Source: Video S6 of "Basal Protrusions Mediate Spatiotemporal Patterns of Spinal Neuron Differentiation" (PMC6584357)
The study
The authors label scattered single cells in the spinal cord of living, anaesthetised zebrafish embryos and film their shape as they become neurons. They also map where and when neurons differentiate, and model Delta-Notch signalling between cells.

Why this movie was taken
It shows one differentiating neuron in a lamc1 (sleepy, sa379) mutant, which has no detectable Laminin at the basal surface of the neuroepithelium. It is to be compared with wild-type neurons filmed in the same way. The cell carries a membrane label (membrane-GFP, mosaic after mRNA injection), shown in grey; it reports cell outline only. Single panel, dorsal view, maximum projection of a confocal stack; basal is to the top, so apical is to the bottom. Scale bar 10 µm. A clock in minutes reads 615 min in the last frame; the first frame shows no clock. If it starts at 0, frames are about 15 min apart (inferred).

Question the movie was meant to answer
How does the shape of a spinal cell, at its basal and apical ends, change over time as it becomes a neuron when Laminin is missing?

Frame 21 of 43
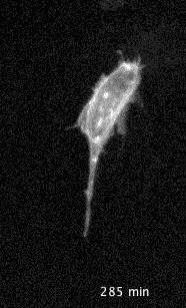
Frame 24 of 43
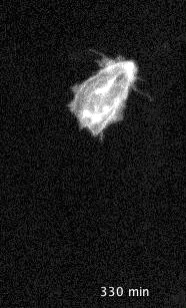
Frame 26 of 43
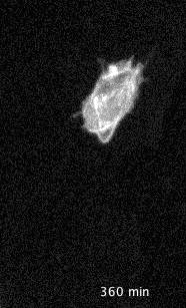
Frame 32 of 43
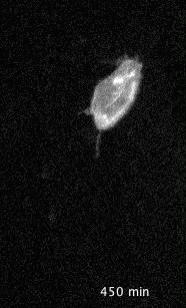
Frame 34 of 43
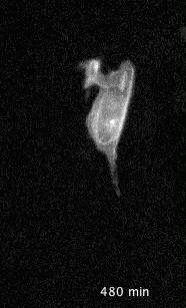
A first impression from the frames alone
One basal corner stays nearly fixed for over five hours, like a focal anchor. From about 285 to 615 min the cell loses its apical process, regrows and drops new ones, rounds up and grows an arm. The same pointed basal corner stays within roughly 2 µm by eye and often carries a short spike (525 and 615 min). The apical end moves far more. My notes recorded that the basal edge held level but not that one point seems to be held. Inference: without Laminin and without an apical junction, the neuron may still have a local anchor, perhaps to a neighbouring cell, residual matrix or another matrix receptor. This would weaken the idea that basal grip simply fails in this mutant.

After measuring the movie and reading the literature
Newborn neuron's basal side merely stays put
In one zebrafish embryo lacking laminin, one side of a newborn neuron stayed within about a micrometre of the same place in the film for five hours, but one normal neuron was about as steady, and nothing in the film shows whether the cell was attached to anything.

What is missing comes first: the movie has no landmark, adhesion marker or cutting experiment, and shows one mutant cell. Whether the corner is anchored cannot be told.

The cell is a spinal neuron in a laminin-deficient (lamc1) zebrafish. It leaves the apical surface, briefly regrows processes, rounds up and sends out an arm. The first reader noticed one pointed basal corner that seems held and proposed a focal anchor.

The stillness is there in the panel. From 285 to 615 min the corner's rms displacement is 0.87 µm. It is steadier than the cell's centre, 1.11 µm, especially late, 0.71 against 1.10 µm. I first reported these as equal, which was wrong, and the corrected figures favour the reader. Two parts of the description are too strong. The whole right and basal-right face varies by only 0.57-0.85 µm, so a side is quiet rather than one point; and the spike reaches 1 µm in only 6 of 23 frames. Corner movement follows whole-soma shifts sideways (r = 0.62) but hardly along the basal-apical axis (r = 0.19).

Stillness in the panel is not stillness in tissue. Other cells seem to have been erased, as Methods say was done occasionally, and the faint basal band jumped about 2 µm early in the movie.

One wild-type neuron (Video S1) gives the only comparison. After apical detachment its basal corner, away from the growing axon, has rms 0.81 µm over 15 points about 15 min apart, against 0.82 and 0.71 µm in two 15-frame windows of the mutant. So steadiness of this size occurs with laminin. The match is not complete: the wild-type corner is no steadier than its centroid (0.74 µm), and at a higher threshold its tracking worsens to 1.7-2.3 µm while the mutant's does not.

The source paper shows the corner in Fig. 6A without comment, somata staying basal in wild type in Fig. 1B, and neurons lying basally in lamc1 mutants in Fig. S4A. Its laminin claim is about protrusion length; no passage read says basal grip fails. Later work describes the same sequence of steps in wild type (PMC9638849).

I judge ordinary basal retention, with shape change on the other sides, most likely (about 75%), and a focal anchor possible (about 12%). Seen: a quiet side in one mutant and one wild-type cell. Untested: its cause. Tracking several lamc1 and wild-type cells against their neighbours in raw stacks would decide whether anything is held.

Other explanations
(1) Focal anchor (neighbour, residual matrix, another receptor): about 12%, raised after a check. For: the corner is steadier than the centroid, edge SD is lowest near 45-60 degrees (0.57-0.63 µm; 0.39 at 45 degrees in frames 29-43), pointed shape, y steps uncoupled from whole-soma shifts (r = 0.19). Against: neighbouring directions almost as steady, x steps coupled (r = 0.62), similar steadiness in one wild-type cell, spike in only 6 of 23 frames. Not tested: recoil, adhesion markers. (2) Registration or cropping as the main cause: about 8%. For: no landmarks, other cells apparently erased, no registration step described for these movies. Against: centroid moves 1.1 µm rms and whole-soma jumps reach 12 px, so the panel was not centred on the cell; aligning by hand on the basal edge is not excluded. (3) Passive wedging between unlabelled neighbours: a form of the best explanation, inseparable here because neighbours are dark. About 5% left for others.

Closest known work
Nearest: PMC6584357 (opened), which shows basal soma retention in wild type, basal neurons in lamc1, and this cell in Fig. 6A. Left as new: only a measurement of how steady one mutant cell's basal corner is. PMC9638849 (opened, passages): axon initiation in wild-type zebrafish spinal neurons; same sequence of retraction, transient filopodia, then a baso-ventral axon; no anchored corner in passages read. PMC3087191 (opened, passages): without Laminin alpha1, retinal ganglion cells go through a multipolar stage; resembles the process regrowth, different tissue and subunit. PMC2857861 (opened, passages): laminin alpha1 mutation phenocopies facial motor neurons escaping the hindbrain; a contrast. PMC7108867 (opened, passages): fibronectin adheres neural tube to paraxial mesoderm; a possible other matrix, not tested on neurons.

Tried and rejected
Background patch registration: shifts in frames 2-8 and 12-22 disagreed or hit the search limit; only the ridge position in frames 1-6 was used. Wild-type corner against the neighbouring pair: rms 1.2 µm, larger than in the panel, but the neighbour block is cropped and changes shape. Video S2 rear edge: lateral view, growing neurites and a mis-read scale, so not used. Small openings (part of): furthest point jumps to filopodia or arm. Wild type at threshold 55: corner rms 1.7-2.3 µm, reported as against the match. Video S4: two overlapping cells in telencephalon with axons growing from the basal end, not comparable. Withdrawn: 'corner about as steady as the centroid'.

